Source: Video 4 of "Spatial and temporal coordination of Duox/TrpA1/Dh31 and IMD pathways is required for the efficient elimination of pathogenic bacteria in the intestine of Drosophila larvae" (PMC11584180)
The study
The authors feed third-instar (L3) Drosophila melanogaster larvae food containing GFP-producing bacteria, then film the intact, translucent animals to follow the bacteria in the intestine. They compare bacterial species and host genotypes.

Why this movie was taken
It is part of the basic description of ingested bacteria in control larvae. One control larva (the paper's reference control is Canton S) ate yeast mixed with Lactiplantibacillus plantarum-GFP, a Gram-positive gut commensal, for 1 h. It was then moved to a glass slide in a wet chamber without food and filmed on a fluorescence macroscope. There is a single panel. Bright green reports the GFP bacteria; no fluorescent reporter in the larva is described. One image was taken every 5 min for about 10 h according to the caption (the text mentions 16 h of observation); many frames in the file are repeats. No clock, scale bar or head/tail label is visible in the frames supplied.

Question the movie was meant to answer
Where in the larva is the bacterial fluorescence after feeding, and do its position and brightness change over the following hours?

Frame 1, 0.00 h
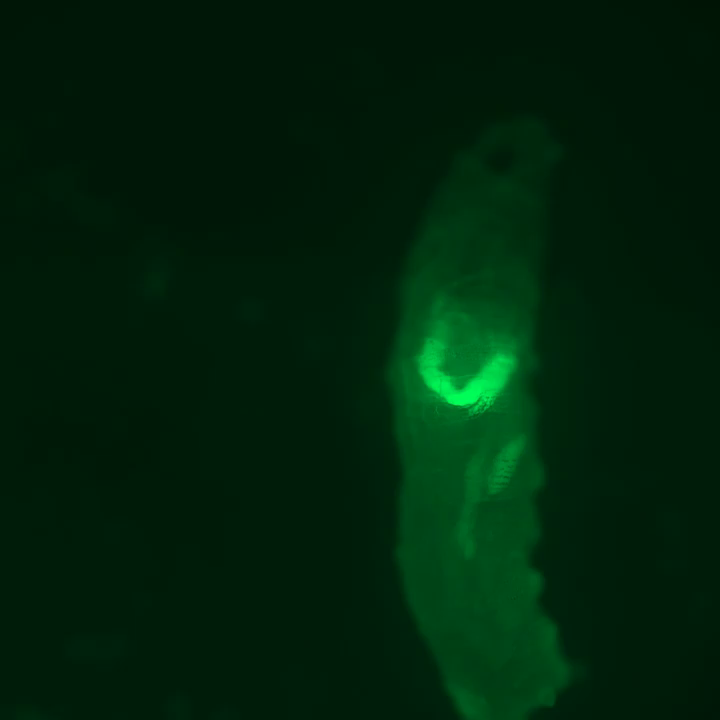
The system is the larval gut: a coiled epithelial tube, wrapped in visceral muscle, that moves food from mouth to anus. In the midgut, enterocytes digest and absorb, enteroendocrine cells release peptides that can tune contraction, and a chitinous peritrophic matrix normally keeps bacteria away from the epithelium. Acid in the middle midgut, digestive enzymes and antimicrobial peptides can kill bacteria; *L. plantarum* is a commensal that in other studies tolerates this passage and aids larval growth. With no further food arriving, the movie asks whether the ingested bacteria stay put, move on, multiply or fade.

At the start, the larva has already concentrated *L. plantarum*-GFP in one U-shaped loop of gut at mid-body. The sharp edges suggest that the bacteria lie in the lumen rather than spreading through the hemolymph. Two fainter stretches, a thin strand and a cross-banded segment, probably hold fewer bacteria, lie deeper, or reflect gut autofluorescence; the banding may come from circular muscle or epithelial folds. The weak body-wide glow is probably tissue autofluorescence plus scattered light. The tapered end with a dark spot is probably the head with its mouthparts, but without a label I cannot firmly assign the loop to a midgut region, and one frame cannot show whether its contents are moving.

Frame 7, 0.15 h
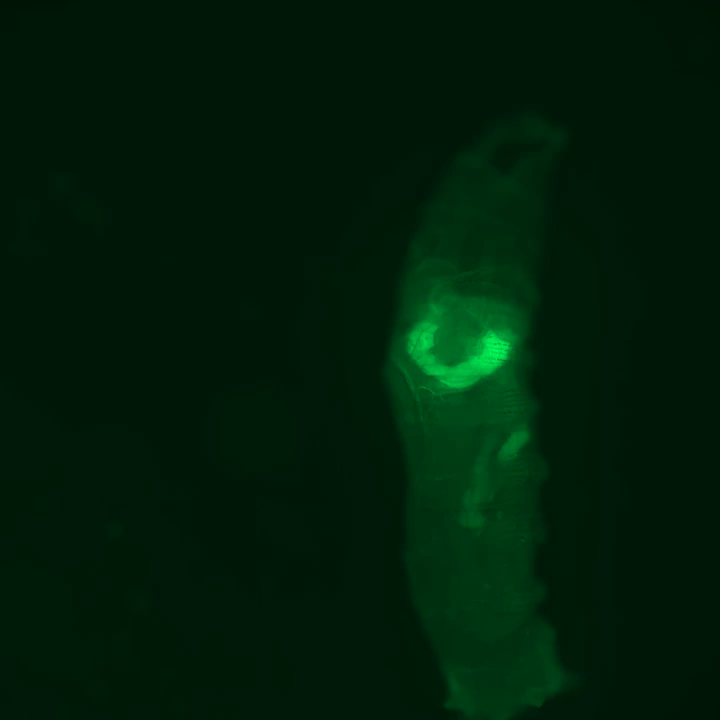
The larva moves its gut as a unit while keeping *L. plantarum* in the same loop. By the next fresh view the loop opens from a narrow U into a broader arc and shifts slightly headward; the two fainter stretches behind it shift the same way, and the head end changes shape. That shared displacement points to body-wall contraction carrying the viscera, probably with some visceral-muscle reshaping of the loop. In dissected control larvae the midgut junction contracts about ten times a minute [PMC2933646], so views about nine minutes apart catch only different postures, never a single wave. No bacterial front advances down the gut, so there is no sign of net transit yet. The glow of the whole body, head included, falls together with the loop's signal, which points to focus or illumination rather than bacterial loss.

I would revise my reading of the banding: similar dark rows now cross the loop and faintly continue over nearby body wall, while the posterior patch has lost them. They are probably cuticular denticle rows overlying the gut, not its muscle or folds. The fine branching lines beside the loop are probably tracheae.

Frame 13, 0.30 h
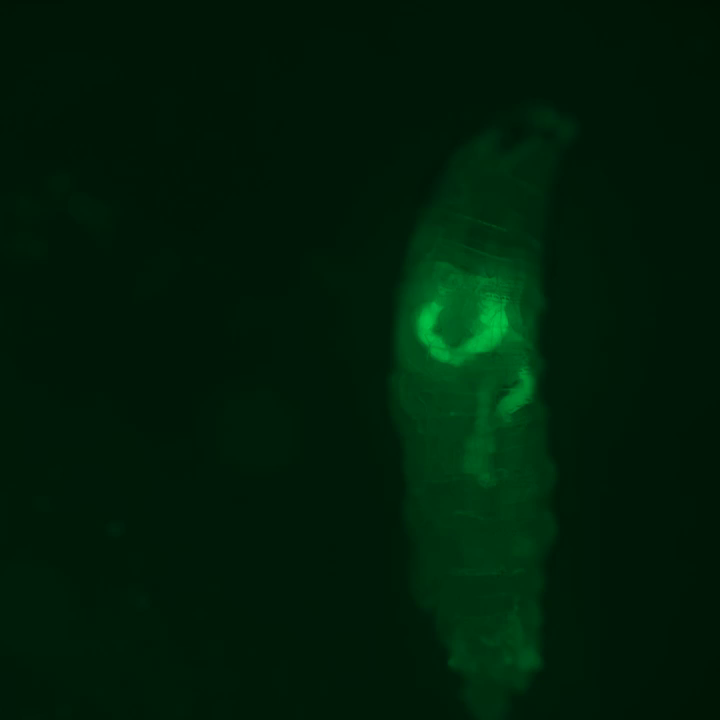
The larva has contracted and re-posed again, and *L. plantarum* still sits mainly in the same loop. The loop closes back from a broad arc toward a narrower U. Both posterior stretches move headward further than the loop does, so the gut segments crowd together, as expected if body-wall muscles shorten the trunk around loosely suspended viscera. Transverse folds also now show along the trunk. The dark rows have slid headward relative to the loop, which supports reading them as cuticular denticles over the gut.

The lateral posterior patch has become longer, curved and somewhat brighter, while the loop is thinner and its signal is about a fifth lower. Visceral muscle may have pushed a little of the bacterial content into that segment, but rotation or a change in depth could simply expose more of it. A persistent shift across later postures would favour transfer; for now there is no clear evidence of net transit or bacterial killing.

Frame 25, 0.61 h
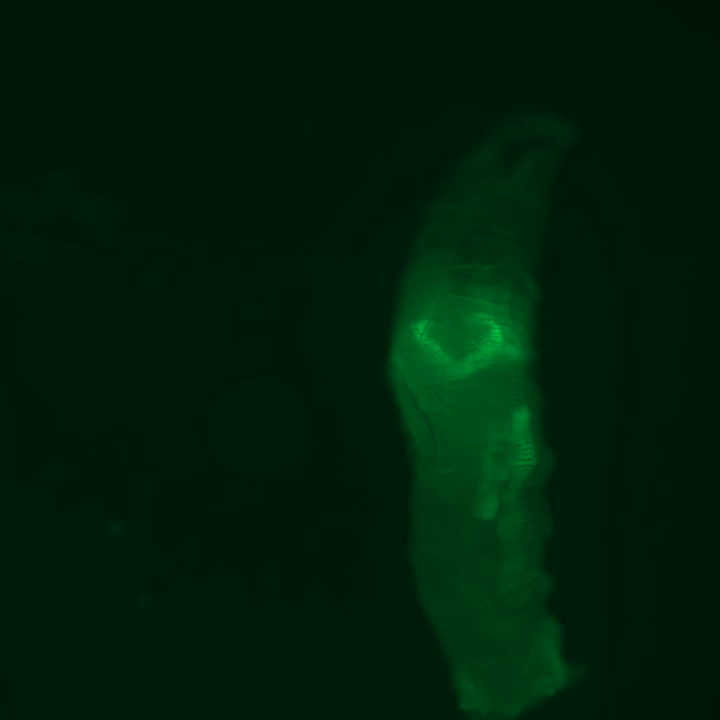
The larva has relaxed and lengthened its trunk, then shifted again, and in doing so reveals how its gut is connected. In the first step, a continuous labelled tube runs from the lateral limb of the loop along the flank into the posterior lateral patch. That patch is therefore probably the same stretch of intestine as the loop, carrying *L. plantarum* in its lumen, rather than a separate autofluorescent organ. Denticle rows cross both again, consistent with cuticle sliding over the gut.

In the second step, the loop narrows to a dimmer, shallow V, its visible link to the patch is lost, and a faint band extends behind the patch along the flank. Visceral muscle may have squeezed some content onward, but the nearby trunk glows more diffusely as the loop dims, so a deeper or rotated loop scattering its light is at least as likely. Bacterial killing is not needed to explain one abrupt dimming; recovery in a later posture would argue against true loss.

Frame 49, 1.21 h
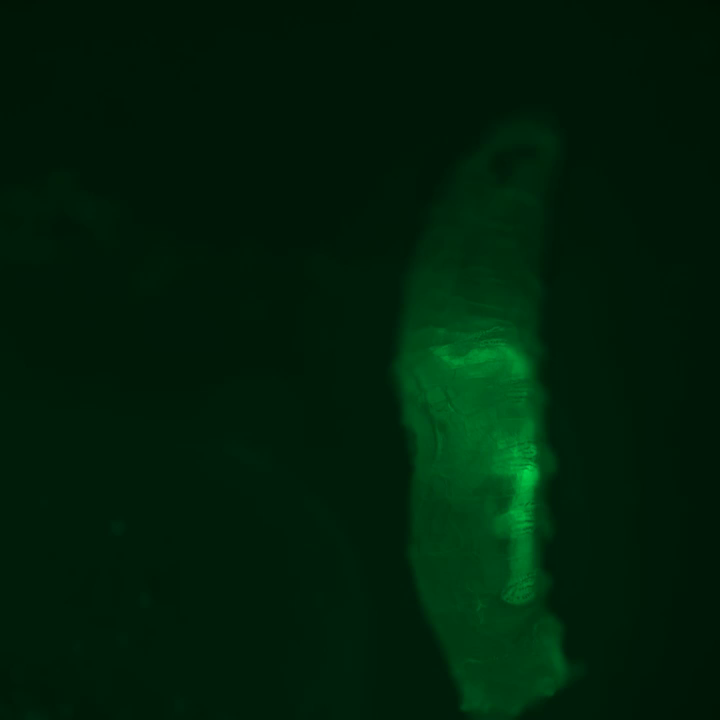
The gut now carries much of its visible *L. plantarum* signal in the flank segment behind the loop. The faint band seen there earlier brightens into a long tube, first in one step as the loop rounds out again and its flank link reappears, then further as the loop dims. By the end the loop is a shallow arch, still labelled, and the flank segment is the brightest gut. This shift persists across several postures, which by my earlier test favours visceral muscle pushing lumen contents out of the loop. The tube fills along an already faint path, and its blunt tailward end then barely advances, so bacteria may be accumulating there rather than passing through.

Rolling remains a rival: the medial strand disappears, and crisp denticle rows over the tube suggest it lies just under the cuticle. Because the gut is coiled, tailward is not necessarily downstream. Steps this abrupt argue against bacterial growth as the main cause, and nothing here requires killing.

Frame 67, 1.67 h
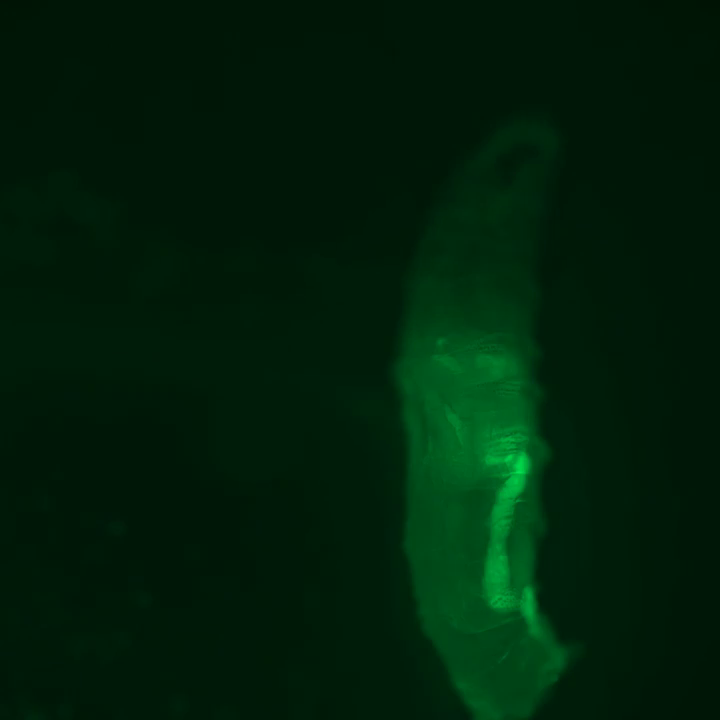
The gut keeps shifting its visible *L. plantarum* load from the mid-body loop to the flank segment, and the shift now looks less like posture alone. The loop breaks into two patches, partly re-forms as a dimmer arch, then fades to diffuse remnants. Over the same steps, the flank tube brightens and stays bright through each pose. Visceral muscle is probably moving luminal contents between these connected segments. The whole visible gut signal also rises by about a third, which pure transfer would not do, so better exposure of the flank segment under the cuticle probably adds to it.

In the last step, the tube becomes narrower, sharply outlined and bowed away from the body edge, consistent with slight rolling or gut-wall contraction. A thin labelled streak also appears, not out of the blunt end but beside it, on the body-edge side, where it continues a paler band lying parallel to the tube. That band may be a second gut limb, with bacteria entering its tailward stretch; a body-wall fold catching scattered light is also possible, so I would not yet call it transit toward the anus. The blunt end may be a bend rather than a stopping point. The strong remaining signal gives no sign of wholesale bacterial killing.

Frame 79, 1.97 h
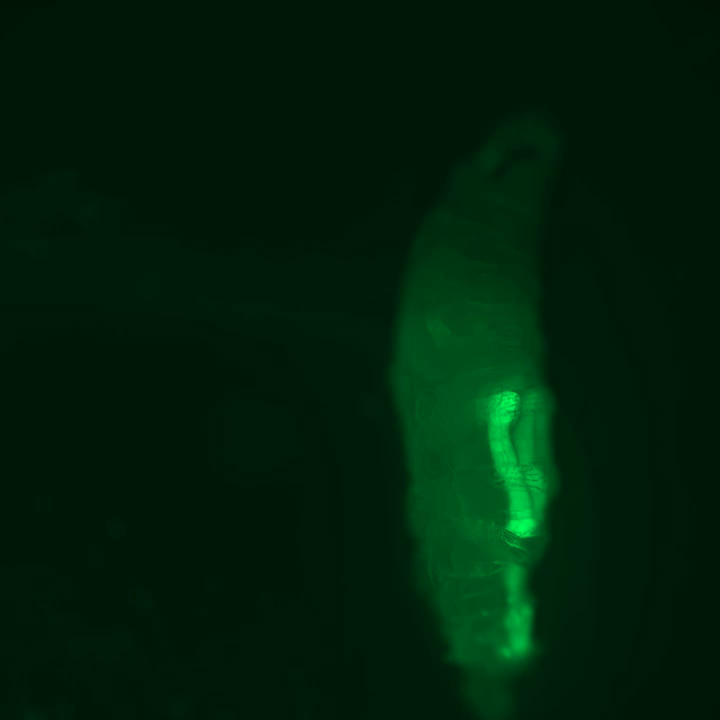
The gut now holds almost all of its visible *L. plantarum* in the flank segment and the stretch behind it, with the mid-body loop reduced to faint haze. In the first of two steps, the flank tube brightens, pinches to a narrow waist and swells at both ends. Circular visceral muscle constricting the middle would displace contents in this way, although a twist could also narrow it.

In the second step, the trunk shortens, the tube moves headward and its waist disappears, so the constriction was reversible. Between these two views, about nine minutes apart, the short tailward streak is replaced by a longer, patchy strand ending in a bright patch near the tail, where the body had carried no label before. That makes my body-wall-fold explanation less likely and favours labelled contents reaching a more posterior gut stretch, possibly hindgut. The dark, folded gap between tube and strand hides any connection. No separate mass lies outside the body, but expelled bacteria lying flat on the cuticle could look much the same. The paler band beside the tube persists and remains a candidate second gut limb.

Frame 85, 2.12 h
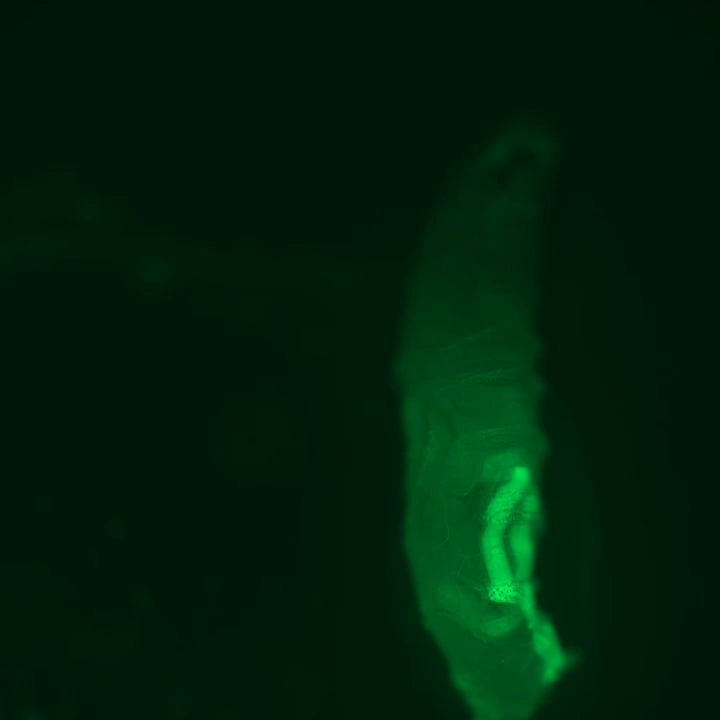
The larva lengthens its trunk in one step and carries the loaded gut tailward, exposing more of its layout. The head stays in place while the flank tube moves back as a unit and bows, so body-wall relaxation with some rolling explains most of this shift. The summed gut signal is now well over three times its value at 0.61 h, so these segments are also better exposed, or their GFP brighter, than when the load was last mainly in the loop.

The paler band beside the tube is now brighter and better defined, which favours a second gut limb holding *L. plantarum* over scattered light, and the tailward strand runs on from it. The two limbs may be joined by a hairpin turn at their headward ends, but overlap could mimic that.

The strand ends at a pointed bulge on the body edge. That bulge was already there, unlabelled, from the first view, so it is part of the larva, possibly the lobes around the anus, and not a pellet of expelled bacteria. If the coarse dark dots are ventral denticles, this edge is ventral. The larval hindgut is described as lying dorsally [PMC4244571], so the strand may be only its final stretch descending to the anus; a film of expelled bacteria on the ventral cuticle remains possible. A faint curved segment behind the tube is probably another gut loop with little label. Neither bacterial growth nor killing is evident.

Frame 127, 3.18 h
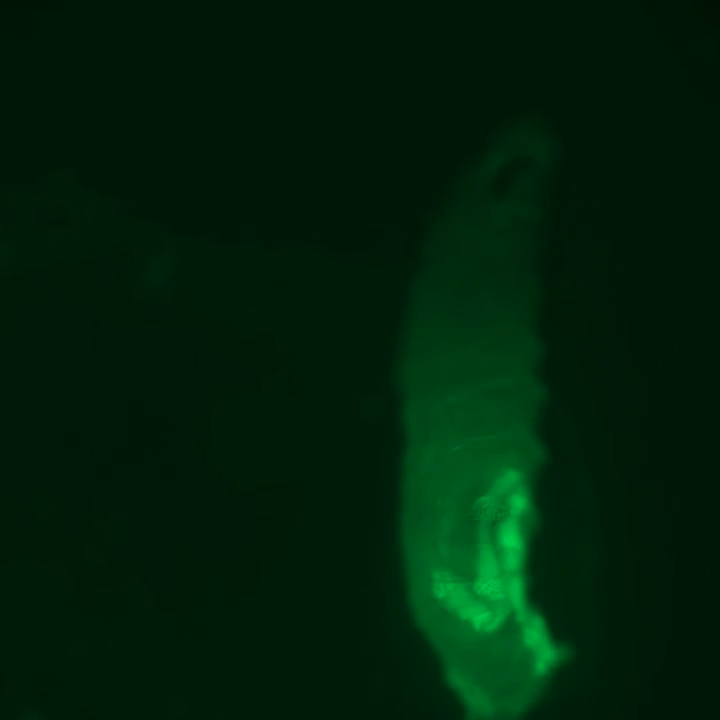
The gut redistributes *L. plantarum* again, from the flank tube into the curved segment behind it. For the first 20 minutes or so that segment stays faint; it then brightens and dims as the larva changes pose, before becoming one of the brightest stretches in the last two steps, just as the flank tube dims and thins. Visceral muscle is probably pushing contents around a bend at the tube's blunt end, though rolling could also expose the curved segment and hide the tube. If they are connected, that end is a turn rather than a stopping point, and this loop is no longer poorly labelled as I described it.

The curved segment and parallel limb now look lumpy, with narrow waists, consistent with circular-muscle constrictions breaking the contents into boluses. The tailward strand and pointed bulge barely change, so I see no fresh expulsion; retained hindgut contents or bacteria stuck to cuticle both fit. Dimming in one limb while another brightens argues for redistribution over general killing.

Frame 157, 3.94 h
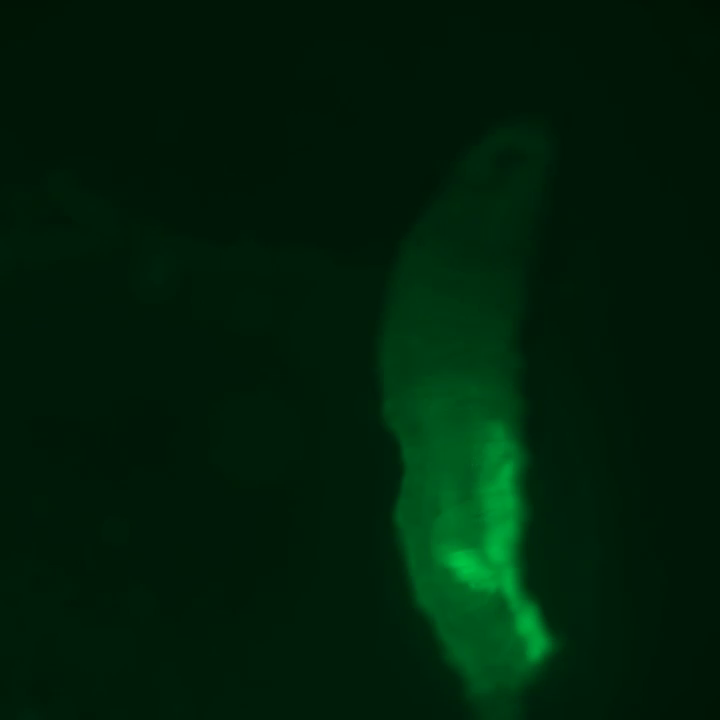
The gut holds *L. plantarum* in the same set of posterior segments while the larva changes pose around it. The first new view is almost unchanged from the last. The labelled limbs then bow together and largely return, so that change was postural. In the last two steps the flank tube and parallel limb merge into one broad band, first short, then stretched headward, and the denticle patches over them disappear. Rolling that superimposes the limbs, plus body-wall contraction and relaxation, explains this best.

The curved segment breaks into clumps, then becomes short and compact. Visceral muscle may be squeezing its contents, possibly back toward the limbs, but foreshortening would look the same. This weakens my case for one-way transfer into that segment.

The tailward strand persists and its tip becomes less pointed, with no visible expulsion. Nearly four hours in, the strong, still localised signal argues against rapid clearance or wholesale killing, although brightness alone cannot prove viability.

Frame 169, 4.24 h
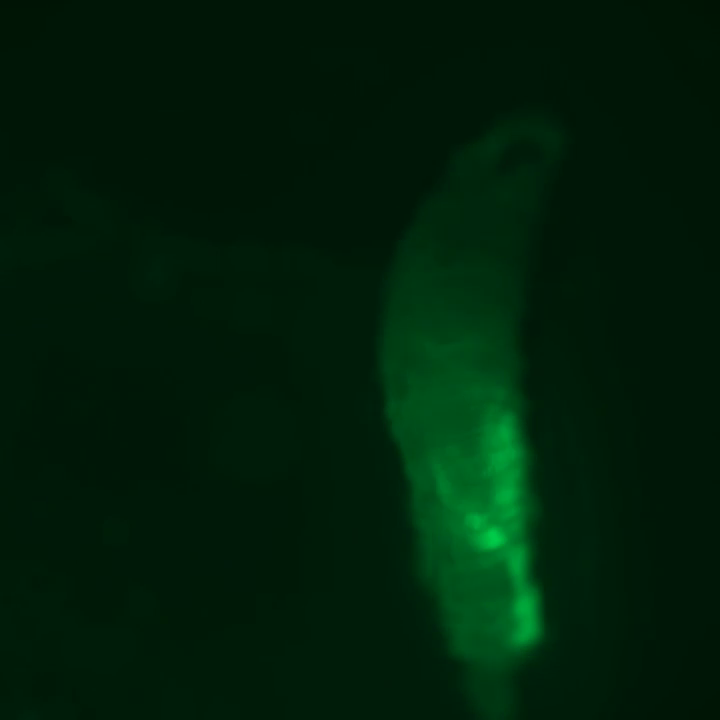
The larva re-poses twice, and its gut keeps *L. plantarum* in the same posterior segments. In the first step the trunk straightens. The curved segment changes from a compact clump to a smooth limb with a bright knot where it meets the flank band and tailward strand, so its earlier shortening was reversible, by contraction or foreshortening. Because the gut is an unbranched tube, this apparent three-way junction must include an overlap, and the knot may simply be superimposed lumens.

In the last step, the rear trunk moves headward and the curved segment splits into small clumps, with a faint thin line running headward from them. Circular visceral muscle may be dividing its contents, but oblique dark rows, probably denticles, now cross the flank band again, so rolling and cuticle overlay could also contribute.

The strand's tip becomes blunt, still ahead of the dim tail extension, possibly the posterior spiracles. That fits a ventral anus just in front of them, with bacteria retained in hindgut, though cuticle-bound bacteria remain possible. I see no expulsion. Yet the summed gut signal is now about a quarter lower than near 3 h while the head's glow is unchanged, so slow loss of bacteria or GFP has begun, or the gut has sunk deeper.

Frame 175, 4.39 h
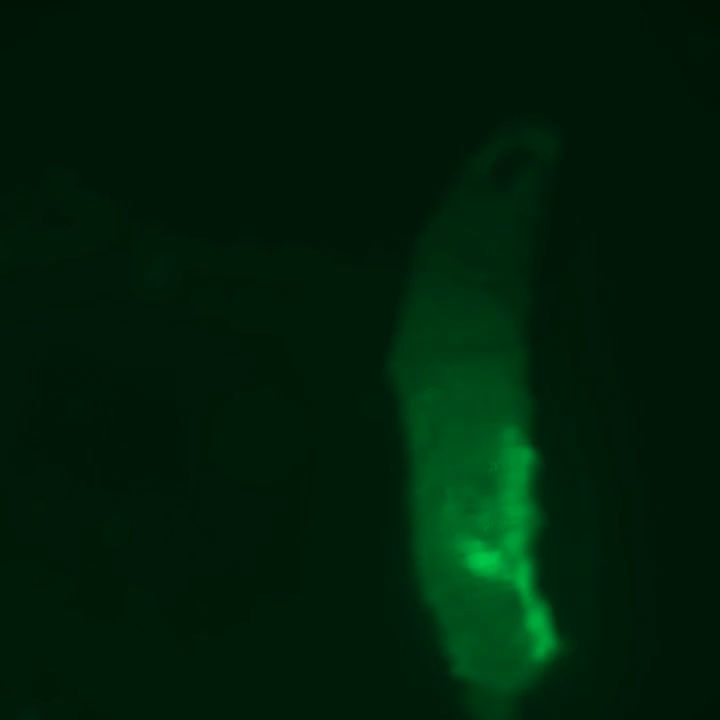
The larva re-poses in one step, while its gut keeps *L. plantarum* in the same posterior segments. The labelled limbs all shift slightly tailward and the flank band comes to lie along a scalloped body edge. The oblique denticle rows over it fade, so rolling with some trunk lengthening explains most of the change.

The two clumps in the curved segment become one oblong mass, and the faint line running headward from them dissolves into haze. If circular visceral muscle had split the contents, that constriction has relaxed and the boluses have rejoined; a changed viewing angle could also merge them. A thin labelled bridge now runs from this mass to the start of the tailward strand, hinting that the curved segment may feed the strand while the flank band overlaps the junction.

The strand narrows and its tip is pointed again, so tip shape probably follows posture rather than defecation. No expulsion is evident, though views this far apart would miss it: fed control larvae defecate about every 38 s in other work [PMC4244571]. The summed signal hardly changes in this step.

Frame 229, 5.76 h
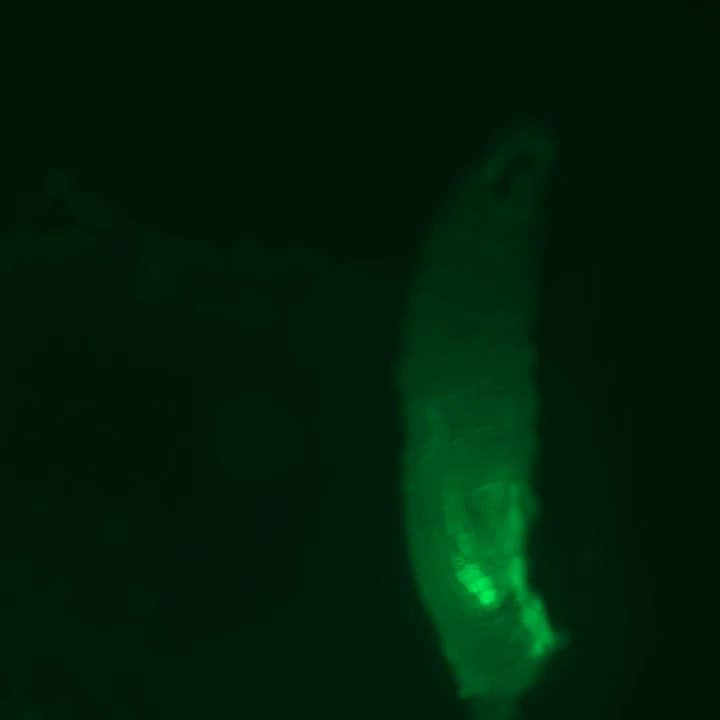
The gut now keeps its brightest *L. plantarum* signal in the curved segment, while the flank band becomes dimmer and patchier. The band fades over several poses, with a brief bright spot at its headward end around 4.85 h, so some real emptying is plausible. Visceral muscle may be moving its contents into the curved segment or onward, though greater depth or rolling could also dim it.

The curved mass lengthens obliquely, moves headward as the trunk shortens near 5.5 h, then returns tailward as it relaxes. A faint limb running headward from it becomes clearer, probably a continuation of this segment. Fine dark lines now divide the mass into blocks; their sharpness suggests overlying denticles or folds rather than new muscle constrictions.

The bridge to the tailward strand comes and goes, so its connection remains unproven. The strand's tip rounds and then sharpens again with posture, without clear expulsion. Persistent bright clusters argue against wholesale bacterial loss.

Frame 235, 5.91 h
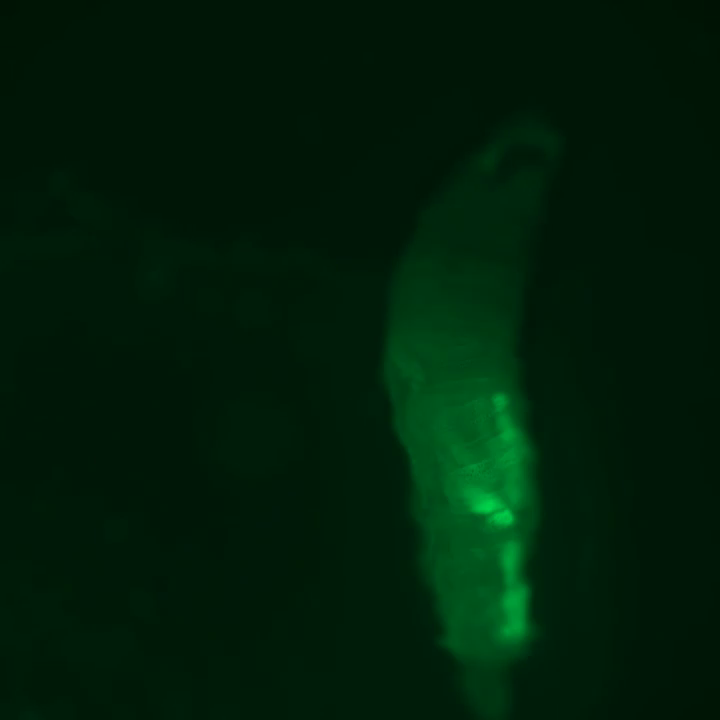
The larva re-poses in one step, and its gut keeps *L. plantarum* in the same segments. The curved segment's bright mass moves well headward and toward the flank, while the strand's tip near the tail barely shifts and a dark gap opens between them. A loosely suspended midgut loop sliding past a hindgut tethered at the anus would behave this way, although bacteria stuck to the tail cuticle would also stay put.

The flank band brightens and regains a bright knob at its headward end, like the one near 4.85 h. Its earlier fading was therefore probably more posture or depth than the emptying I suggested, though contents pushed back by visceral muscle could look similar.

The mass is shorter, and one oblique dark line has replaced the several that divided it, which fits changing cuticular overlay. The strand straightens and its pointed bulge nearly vanishes, without visible expulsion or an abrupt loss of signal.

